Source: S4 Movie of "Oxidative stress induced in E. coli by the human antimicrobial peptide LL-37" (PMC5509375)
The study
The authors flow antimicrobial peptides over live E. coli in a microfluidic chamber and use single-cell phase contrast and fluorescence imaging to follow growth, membrane state and oxidation-sensitive dyes, with and without oxygen.

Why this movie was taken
It is an example of the hydrogen peroxide assay in aerobic growth. A single E. coli cell (MG1655 background) expresses the peroxidase APEX2 in its cytoplasm from a plasmid. APEX2 catalyses the reaction of the permeable dye Amplex Red with hydrogen peroxide to form resorufin, which fluoresces red. Left: phase contrast. Right: red-channel fluorescence (resorufin), shown in grey. Flow of 4 µM LL-37 (the aerobic minimum inhibitory concentration) plus 10 µM Amplex Red starts at t = 0. 30°C; 50 ms exposures, 12 s per complete imaging cycle; printed clock from -5.0 to 29.8 min. No scale bar; camera pixels correspond to about 110 nm at the sample, but it is unsure whether the movie was rescaled.

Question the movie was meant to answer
Does resorufin fluorescence change inside or outside the cell after LL-37 is added, and if so when, and what happens to the cell's length and appearance?

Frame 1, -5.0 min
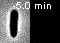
This is a single living E. coli cell, its cytoplasm enclosed by an inner membrane, a thin peptidoglycan wall and an LPS-covered outer membrane. In aerobic growth, electrons pass along the respiratory chain in the inner membrane to oxygen. A few electrons stray to oxygen from reduced flavoenzymes, making superoxide and hydrogen peroxide; in steadily aerated E. coli the respiratory chain itself appears to be a minor source (PMC11495604). In other work, the peroxidase AhpCF and catalases hold internal peroxide near 50 nM (PMC11495604). The plasmid-encoded APEX2 in the cytoplasm would spend some of that peroxide turning Amplex Red into fluorescent resorufin. The experiment asks whether LL-37, a cationic helical peptide that binds LPS and can permeabilise both membranes, pushes peroxide production beyond what the scavengers can clear.

Five minutes before peptide and dye arrive, the cell appears intact: a smooth, turgid rod, evenly phase-dark as expected of a cytoplasm packed with protein, with no clear division constriction, bleb or shrinkage from its poles. The phase image is clipped to black, so modest density differences inside would be hidden. The red channel is dark, as it should be without Amplex Red; this shows negligible autofluorescence at this display setting, but cannot show that peroxide is absent. One frame also cannot show growth.

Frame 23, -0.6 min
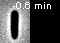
The cell is growing: over 4.4 minutes it lengthens by about 6% while its width barely changes. The gain builds up gradually, and if exponential it implies a doubling time of very roughly 50 minutes, with wide uncertainty over so small a change. That would be reasonable for healthy E. coli at 30°C.

In other work, rods grow this way because MreB-guided synthases insert new peptidoglycan along the side wall while turgor keeps the envelope stretched. Lipids, LPS and outer-membrane proteins are added alongside, and cytoplasmic synthesis keeps pace. The still phase-dark, smooth rod fits that, and no septum is visibly pinching in. Sustained elongation makes active energy metabolism, and so respiration with its low peroxide leak, very likely, though neither is measured here.

The red channel stays dark, as expected before Amplex Red arrives. This growth is the baseline for judging LL-37: a later halt or shrinkage would depart from active elongation.

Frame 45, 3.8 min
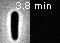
The cell stops elongating a little over a minute after LL-37 starts to flow, and is now shrinking. It keeps growing at its earlier pace until about 1.2 min, then loses roughly 1.5% of its length and narrows very slightly by 1.8 min, and holds that size to about 3.4 min, when the earlier rate would have added a few percent. From then it shortens by about 3% by 3.8 min, both poles drawing in, with a slight narrowing. The loss runs through successive frames and exceeds frame-to-frame scatter, so it is not a flicker.

LL-37 has probably bound LPS and begun disturbing the envelope. In other E. coli work at this dose, growth halts within 2 min and the cell shrinks as the peptide reaches the periplasm, which was attributed to peptidoglycan stiffened by bound LL-37 (PMC6338858); lost turgor could also shorten the rod. No permeability marker tests this here, and the still phase-dark cell argues against gross lysis.

The red background starts rising at about 2.4 min and is faint but clear by 3.8 min, evenly, without outlining the cell. That resorufin probably arrives with the flow, either as traces in the Amplex Red or from other cells upstream. The arrest thus precedes any detectable cell-localised resorufin, though peroxide below this display's sensitivity is not excluded.

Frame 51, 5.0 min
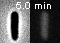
The cell's interior has abruptly begun accumulating resorufin, probably because LL-37 has just breached its inner membrane. The red channel shows no cell outline through 4.6 min, then a faint signal along the whole rod at 4.8 min that doubles by 5.0 min. In a sister cell carrying Sytox Green as well, resorufin and Sytox Green begin within about 0.1 min of each other, so this onset is likely to mark inner-membrane permeabilisation too, though this movie has no such marker. The breach could raise peroxide by disturbing metabolism or respiration, admit more dye, or weaken peroxide scavenging; onset alone does not separate these.

The phase image supports a sudden breach. The cell keeps shrinking, losing roughly 5% more of its length and narrowing slightly from 3.8 to 4.4 min, for a total loss of about 8% since 3.4 min. It then reswells, starting at 4.6 min, and regains most of that length by 4.8 min as resorufin appears. The swing spans several frames and is far larger than frame-to-frame scatter. Another sister cell swells in the same abrupt way one frame before Sytox Green enters it. Water and solutes are probably rushing in through the newly leaky membrane.

The surroundings brighten slightly too, so some resorufin may be leaking out. The rod stays phase-dark, so gross lysis is unlikely. Growth arrest preceded detectable oxidation by more than three minutes.

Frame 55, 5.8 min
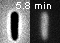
The cell goes on making resorufin faster than it loses it, though the initial burst is already easing. Signal inside the rod roughly doubles over 0.8 min, but it climbs about half as fast after 5.2 min as in the first 0.4 min; a slight dip at 5.6 min lasts one frame and is flicker. Because resorufin accumulates, this slope reflects APEX2 turnover minus escape, not the peroxide level itself. The easing could mean growing escape from a filling pool, or that a first pulse of dye or peroxide is being spent. The continuing rise still implies continuing peroxide supply.

The whole rod brightens together, but this does not locate the peroxide source: small molecules cross a bacterial cytoplasm in about a second, so peroxide made at any one place would mix before one imaging cycle ended. Easier dye entry drawing on normal peroxide production remains possible, and a burst that is fastest at onset would suit it. The surroundings brighten only slightly and evenly, as they had begun to do before this cell lit up, so other cells upstream probably contribute along with any leak from this one.

The cell neither resumes growth nor shrinks further; its regained length holds, still about 4% below its maximum. It stays smooth and phase-dark, so oxidation proceeds without visible lysis.

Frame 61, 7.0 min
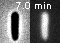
The cell is still oxidising Amplex Red inside its cytoplasm, now more than two minutes after onset. Resorufin signal rises by a little under half over 1.2 min, so peroxide, APEX2 and dye are all still available. The slope is gentler again than before, perhaps because escape grows with the internal resorufin pool, but the signal is nearing the display's white limit, so any coming plateau could be artificial.

Resorufin remains concentrated in the rod despite flow, so production outpaces escape. This does not mean the inner membrane is whole: in a sister cell, resorufin builds up and stays inside while the larger dye Sytox Green is already staining its DNA. Either synthesis is fast enough to outrun leakage, or the dye is held back, perhaps by binding inside. Most APEX2 is probably still in the cytoplasm.

The surroundings also brighten slowly and evenly. Flow should sweep away this cell's own leakage, so other cells upstream probably contribute most of it.

Length and width hold, and the rod stays phase-dark: growth remains arrested, without visible lysis.

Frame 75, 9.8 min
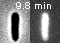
The cell remains full of resorufin, but net accumulation may be slowing. The rod gets clearly brighter from 7.0 to 7.4 min. Its middle then reaches the display's white limit, so continued synthesis there can no longer be measured. The dimmer, unclipped poles and edges gain only modestly afterwards, and part of that gain is the rising surroundings. Escape may be catching up with production, or peroxide, dye or active APEX2 may be declining; the movie cannot separate these.

Outside the cell, the medium's signal roughly doubles, gradually and with no obvious gradient away from the rod. That supports resorufin arriving from other cells upstream, although slow oxidation of Amplex Red in the medium could contribute. The rod still stands out sharply, so much of its product stays inside.

Its length is unchanged within measurement error, where the pre-peptide rate would have added about 4%. Growth therefore remains arrested, and the smooth, phase-dark rod shows no lysis or blebbing.

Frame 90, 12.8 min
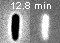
The cell shrinks again: after holding its length to about 10.2 min, the rod shortens steadily, by roughly 5% by 11.4 min and 8% by 12.8 min, while its width falls only a percent or two. Shrinkage is still under way, and this loss persists, unlike the earlier dip that reversed. The cell is probably losing turgor as ions and small solutes leak through an increasingly disturbed inner membrane, letting the stretched wall relax; peptide binding to the wall could also tighten it. A slight tilt could shorten the rod in projection, but not so gradually over a dozen frames with the whole outline sharp.

The cell keeps its resorufin. Most of the rod is at the display's white limit, so the rising medium, which nearly doubles, makes the rod appear to stand out less without showing any loss. The unclipped edges exceed the surroundings by about as much as before, within a tenth, so neither a peak nor a decline in the internal pool can be claimed. Continued synthesis or simple retention would look the same.

The rod stays phase-dark and unruptured, so any leak is probably of small molecules rather than bulk cytoplasm.

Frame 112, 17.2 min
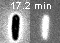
The cell is beginning to lose its even density. Faint lighter patches appear inside the rod around 15.0–15.8 min, one near a pole and another around mid-cell, and are clear by 17.2 min. Phase darkness depends largely on dry mass, so these regions probably hold less protein and ribosomes, through leakage or rearrangement of the cytoplasm around the nucleoid. Because the rest is clipped to black, even a modest loss could reveal them; a focus change could contribute. Sister cells given the same peptide also turn patchy and then pale inside, in one of them a few minutes after Sytox Green enters.

The rod also shortens by roughly another 5% and now narrows by a similar fraction, so its outlined area falls by about a tenth. Together these fit further loss of turgor and contents through a damaged membrane. Its smooth outline shows no burst or bleb.

Resorufin still fills the cell, while the medium's signal peaks at about 13.8 min and then falls by nearly a fifth, suggesting that supply from cells upstream is waning. The unclipped edges still exceed the surroundings by as much as before, so the cell retains its dye. Retained dye does not prove continuing peroxide production.

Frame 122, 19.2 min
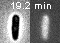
The cell holds most of its resorufin while its surroundings clear. The medium loses about a third of its signal over this interval, and the rod, saturated at 17.2 min, comes off the display's white limit and dims gradually to 19.0 min. As far as clipping permits a comparison, the rod's excess over the medium is steady from 17.8 to 19.0 min, so its dimming to then is mostly the loss of resorufin lying above and below the cell. The sharper drop at 19.2 min occupies a single frame and the medium dips with it, so it is probably flicker in focus or illumination and not a sudden escape.

Other cells upstream are probably making less resorufin, which flow then carries away. Inside this cell, weak continuing synthesis may balance escape, or the dye may be retained by binding. Peroxidase can also oxidise resorufin onward to a non-fluorescent product, but no net loss here calls for that.

The lighter cytoplasmic patches persist and spread a little near one pole and mid-cell, supporting modest loss or rearrangement of dry mass. Length and width fall by only a percent or so, much more slowly than before, so the wall holds and there is no sudden lysis.

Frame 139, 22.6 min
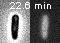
The cell is losing resorufin slowly, if at all, and still holds far more than its surroundings. The rod's excess over the medium is high at 19.4–20.4 min and perhaps 5% lower at 20.6–22.4 min, barely beyond its flicker; the lower value at 22.6 min stands alone and cannot yet be counted as a loss.

The medium fades steadily and by about half, suggesting that upstream cells are producing less resorufin. Since the cell does not fade in proportion, a simple drop in illumination cannot explain it. Much of the rod's dimming is loss of that background. Either some peroxide-driven synthesis continues, or resorufin, mostly an anion at neutral pH, escapes slowly or is bound. In other work LL-37 floods permeabilised cells to tens of millimolar and stays there (PMC6338858), so binding of the anionic dye to the cationic peptide is a possible, untested trap.

The lighter patches near one pole and mid-cell become more distinct, supporting gradual loss or rearrangement of cytoplasmic mass. The rod is perhaps 1% shorter and 2% narrower, near the measurement limit, and its outline remains intact, without a burst or growth recovery.

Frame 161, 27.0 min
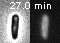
The cell keeps losing density in its cytoplasm while retaining most of its resorufin. The lighter patches near one pole and at mid-cell brighten gradually and extend toward each other along the cell axis, leaving a darker rim. This persists from frame to frame, which favours a real fall in dry mass or a rearrangement of cytoplasm over focus alone. Slow leakage of proteins or other solutes could produce it. Cytoplasm could also be rearranged, although in other LL-37-treated cells nucleoid and ribosomes mixed more instead of separating (PMC6338858).

The low resorufin signal at 22.6 min was flicker, since the rod is brighter again by 23.0–23.4 min. Through frequent one-frame dips, its excess over the surroundings then drifts down by roughly a tenth, while the medium fades by nearly half. Resorufin is therefore leaving, but far too slowly to be simply equilibrating with the medium. Either peroxide-driven synthesis still offsets much of the escape, or the dye is bound or trapped inside.

The length falls by only a percent or so and the width by about 3%, partly because the paler interior shifts the apparent edge. The outline stays intact: there is no regrowth, and any loss of contents is gradual, without a burst.

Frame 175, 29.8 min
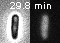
The cell ends the movie arrested and slowly losing cytoplasmic density, but still enclosed. The lighter region near one pole lengthens along the axis and the mid-cell region becomes more continuous with it, leaving a dark rim. This extends the earlier trend and fits slow leakage of proteins and ribosomes or their rearrangement around the nucleoid; phase contrast cannot separate these. Length and outline change by no more than a percent or two.

Resorufin inside barely changes beyond frame-to-frame flicker and remains far above the medium. Net loss is therefore slow, through either continued weak synthesis, slow escape, photobleaching or bound dye. The persistent signal records past oxidation and does not show that peroxide is still being made.

Overall, elongation stopped just over a minute after LL-37 flow began, well before internal resorufin appeared near 4.8 min together with an abrupt reswelling. The oxidation seen here therefore did not trigger the arrest, but earlier oxidation is not excluded. In a sister cell loaded with CellROX Green, the dye begins to brighten at about 1.6 min, soon after that cell stops elongating, and in another it precedes Sytox Orange entry by many minutes, so oxidants that this assay misses may form early. Without regrowth, damage appears lasting, as in other LL-37-treated E. coli, which did not regrow even after rinsing (PMC6338858), though death is not tested here.

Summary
Aerobic metabolism leaks some electrons to oxygen, making peroxide. Cytoplasmic APEX2 uses it to oxidise Amplex Red to resorufin, so the signal reflects production minus loss. Before treatment, the cell elongated about 6% between -5.0 and -0.6 min. LL-37 probably disturbed its envelope soon after arriving: elongation stopped at about 1.2 min, and after a small first loss the rod shrank by about 8% in length between 3.4 and 4.4 min. It reswelled abruptly from 4.6 min, and resorufin appeared throughout the cell at 4.8 min, probably as the inner membrane became permeable. The signal rose fastest at onset, then ever more slowly until it saturated the display near 7–10 min. From about 10.2 min the cell shortened again, fast to about 15 min and then ever more slowly, and it narrowed too; lighter patches appeared in its cytoplasm from about 15 min. The medium cleared from about 14 min, while the cell's own resorufin declined only slowly, by roughly a fifth from 20 min to the end. By 29.8 min the rod was about 15–18% shorter than at 5.0 min and roughly a tenth narrower, with a lighter core and dark rim. It stayed enclosed and neither burst nor regrew, though death was not tested.

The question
Yes: resorufin rises strongly inside the cell, beginning between 4.6 and 4.8 min (clear at 5.0) and saturating the display by 9.8. Outside, the medium brightens faintly from about 2.4 min, before the cell does, peaks at about 13.8 min, then fades; upstream cells probably contribute. Elongation stops more than three minutes before internal resorufin appears. The cell shrinks, reswells at resorufin onset, then shrinks for good (compare 3.4, 4.4, 5.0, 12.8 and 29.8 min) and loses its even phase density. The movie answers timing, location and appearance clearly, but the peak only partly because of clipping. It cannot by itself show increased peroxide production: easier dye entry or weaker scavenging could contribute. No peptide-free, APEX2-free or anaerobic control is shown here.

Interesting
1. The cell's shrinkage largely reverses within two or three frames, just as resorufin appears. The inner membrane probably becomes permeable then, admitting water, solutes and perhaps dye. The length and area change is well above measurement scatter; another cell of the same study swells just as abruptly one frame before Sytox Green enters, and in a third, Sytox Green and resorufin start together. I am fairly confident of the sequence, less so of the mechanism. Imaging phase contrast, Sytox Green, resorufin and a membrane-potential dye together in many cells would order the events.

2. The cell retains resorufin while the medium fades: its excess falls by only about a tenth from 23 to 27 min while the medium loses nearly half, although its membrane is probably permeable by then. Continued synthesis, slow escape or binding, perhaps to the cationic peptide, could explain this. Retention is fairly certain, its cause not. Withdrawing Amplex Red mid-experiment, or adding catalase and APEX2-inactive controls, would help; preloaded resorufin would measure escape.

3. The cytoplasm develops a lighter core and dark rim as the rod shortens and narrows. Protein or ribosome loss, or rearrangement of nucleoid and ribosomes by LL-37, is possible. I am fairly confident of the pattern, which sister cells share, not the mechanism. Quantitative phase imaging with labelled nucleoid, ribosomes and LL-37 would distinguish them.

